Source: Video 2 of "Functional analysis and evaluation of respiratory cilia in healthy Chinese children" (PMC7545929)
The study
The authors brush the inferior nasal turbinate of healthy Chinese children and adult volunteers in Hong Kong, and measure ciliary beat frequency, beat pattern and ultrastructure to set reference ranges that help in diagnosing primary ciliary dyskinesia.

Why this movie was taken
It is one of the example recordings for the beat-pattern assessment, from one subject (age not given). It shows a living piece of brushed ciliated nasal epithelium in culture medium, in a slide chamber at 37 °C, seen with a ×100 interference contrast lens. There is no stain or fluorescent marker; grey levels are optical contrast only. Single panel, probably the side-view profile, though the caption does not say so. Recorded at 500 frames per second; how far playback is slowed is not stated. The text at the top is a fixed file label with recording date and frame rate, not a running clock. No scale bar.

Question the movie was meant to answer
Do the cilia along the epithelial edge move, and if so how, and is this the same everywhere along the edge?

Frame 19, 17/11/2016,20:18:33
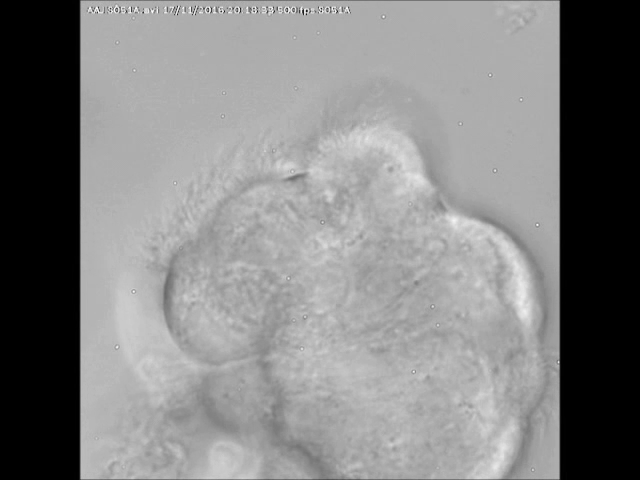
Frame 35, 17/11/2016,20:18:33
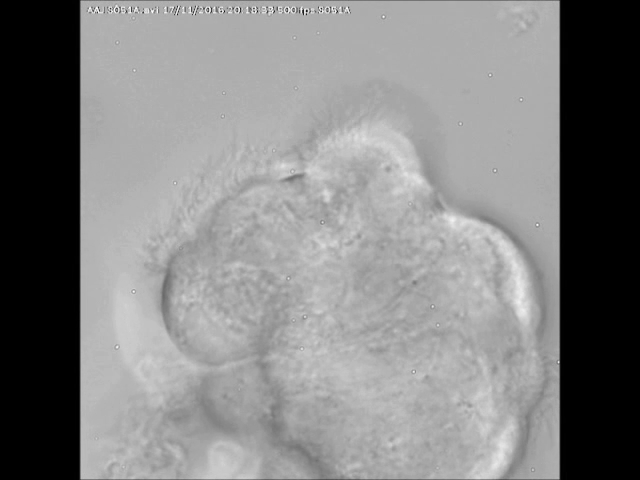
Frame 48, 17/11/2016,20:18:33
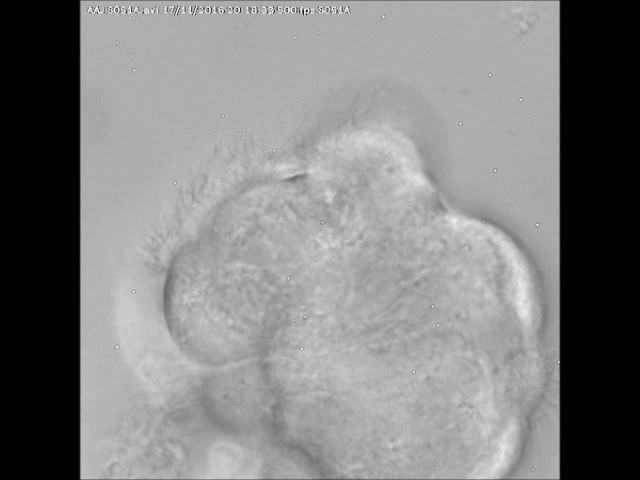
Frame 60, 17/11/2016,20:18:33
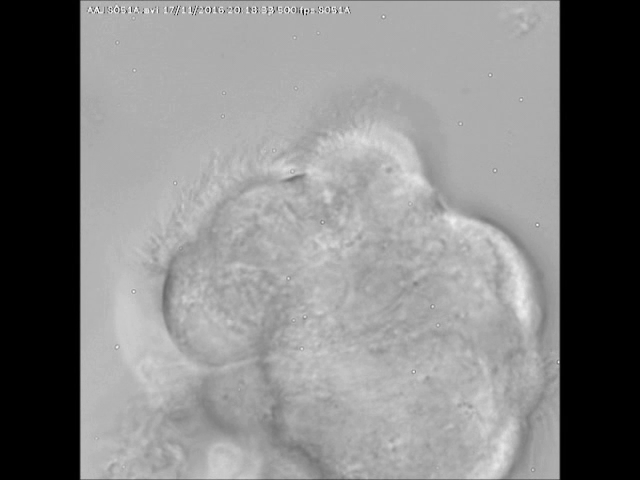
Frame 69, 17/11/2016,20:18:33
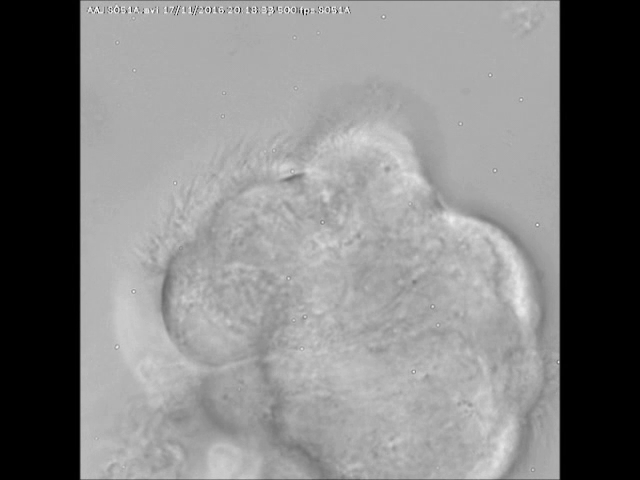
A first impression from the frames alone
The whole fragment rocks at nearly the dome's beat period, possibly reporting ciliary synchrony. Seen: the cell bodies shift back and forth together about every 62-65 ms, most at the dome, while fixed optical specks stay put. Dome postures recur at about 62-72 ms. Known: at low Reynolds number a loose body moves with the force its cilia exert, and forces from cilia at random phases largely cancel. Inference: a visible rhythm at the beat period implies that many cilia, including ones out of view, share a phase. Rocking could then give a label-free readout of collective force and synchrony. Vibration at a similar frequency is not excluded.

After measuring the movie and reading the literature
Brushed nasal tissue rocks near one patch's rhythm
A loose piece of nose lining tilts back and forth by a fraction of a degree at about the same rate as one patch of its beating cilia but not its other patches, and what causes the tilt has not been tested.

What causes the rocking is untested. There is no fixed sample, stopped cilia or empty chamber, and the one phase test possible was negative: in none of four dome boxes did the cilia follow the rocking better than phase-randomised controls.

The rocking itself is real. All eight tissue regions tracked swing together about once per 33 file frames, while specks on the optics and the caption stay still to within 0.02 px. Over 94 tiles the motion is that of a nearly rigid body: translation plus rotation explains 97% of it, rotation is about 0.4 degrees peak to peak, and the apparent pivot lies below the image. The dome moves most mainly because it is farthest from that pivot. The first reader's 62-65 ms holds if one file frame is 2 ms, but near-duplicate frames make absolute time uncertain.

A shaking stage would move everything alike. One free debris clump moved about a quarter as much as predicted and out of phase. That argues against stage or camera shake, but not against a loose fragment responding to moving fluid.

With rigid motion removed, 17 of 25 dome tiles beat within 10% of the rocking period, against 1 of 36 on the left fringe, 2 of 6 in the valley and 0 of 16 at lower right. A leakage test shows the dome rhythm is not residual tissue motion. Against this, the recording holds only four cycles, and in shorter windows dome (35 frames) and left fringe (39-41) come closer.

Other movies weaken the causal reading. Tissue oscillates in four of four, but rocking clearly matches the cilia in only one, Video 3 (28.4 and 28.8 frames). Video 1 (33.6 and 41.8) and Video 4 (48.8 and 56.9) do not match, and Video 5 is unclear. Videos 1 and 2 rock at almost the same period, which keeps outside forcing alive.

I judge it about even that incompletely cancelled ciliary force rocks the fragment, with fluid or vibration forcing the main rival. The synchrony reading is not supported: one patch shares the period, others do not, and rocking needs only incomplete cancellation.

The paper cites this movie for static cilia and does not mention rocking; none of its four figures shows it. The nearest known result is cilia-driven spinning of nasal spheroids; wiggling airway biobots, pipette-held algae and rigid stabilisation of nasal videos are related. What remains new is one fragment rocking at the period of one patch, cause unproven.

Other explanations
1. Mechanical vibration or slosh of the medium tilting a loose fragment: about 30%. FOR: Videos 1 and 2 rock at nearly the same 33-frame period although their main fringes differ; 3 of 4 other movies lack a clear cilia match; debris moves somewhat in the band. AGAINST: tilt rather than shared translation, debris out of phase and about a quarter of the predicted amplitude; Videos 3 and 4 have other periods, though their frame timing may differ; anti-vibration table in Methods. A common rigid stage or camera shake is contradicted; fluid forcing is not.
2. Flow from other ciliated tissue, or cilia at unrelated frequencies, with a chance match to the dome: about 15%. FOR: broad peaks, few cycles, Video 1. AGAINST: 17 of 25 dome tiles match.
3. Camera, codec or registration artefact: about 2%. Specks and caption still; codec rhythm is 5.2 frames.
4. Dome fringe period is only leaked tissue motion: about 2%. Leak simulation too small; stabilisation gain 0.8-1.2 leaves the period unchanged. 31 of 220 interior tiles also peak near 33 frames, so slight residue exists.
5. Whole-edge synchrony: about 1%. Left fringe 1 of 36 and right lower cilia 0 of 16 tiles at the rocking period.

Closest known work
Nearest: PMC5364668 (passages opened), healthy nasal brush explant spheroids spin because of ciliary movement, others do not. Same: cilia move a loose body of nasal epithelium. Differs: steady rotation, not an oscillation near the beat period.
PMC4518898 (abstract opened): nasal brushing videos stabilised assuming rigid transforms, then regional frequencies mapped. Same: rigid sample motion removed first. Differs: vibrations treated as acquisition artefact.
PMC10811512 (passages opened): airway Anthrobots wiggle where propulsion forces nearly cancel. Differs: 30-s behaviour, not beat cycle.
PMC12467051 (passages opened): CiliaBot rotation linked to beat frequency. Differs: mean motion.
PMC7014799 (passages opened): pipette-held Chlamydomonas deflects the pipette at beat frequency, with a cell-free control. Same: body displacement reports oscillating force. Differs: alga with two flagella and a calibrated spring.
PMC8323821 (search abstract only): cell-body rocking in flagellar synchronisation.
Left as new: a small rigid rocking of one brushed nasal fragment at a period matching one patch and not its neighbours; no proof of cause.

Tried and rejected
Phase lock between dome and rocking against phase-randomised surrogates: not significant in 4 of 4 dome boxes. Common-phase test along the dome: low resultant, but fringe contrast would lower it even for synchronous cilia, so weak evidence. Time-window check: rhythm separation persists in direction but shrinks. Video 4 stabilised: no match. First debris tracking was unreliable for large drift and was repeated iteratively. First spectra were dominated by the 5.2-frame codec rhythm and redone below 0.1 cycles/frame. Tissue deformation: affine adds almost nothing over rigid. Exact time base not recoverable. Not possible here: fixed tissue, stopped cilia, empty chamber, longer recording.

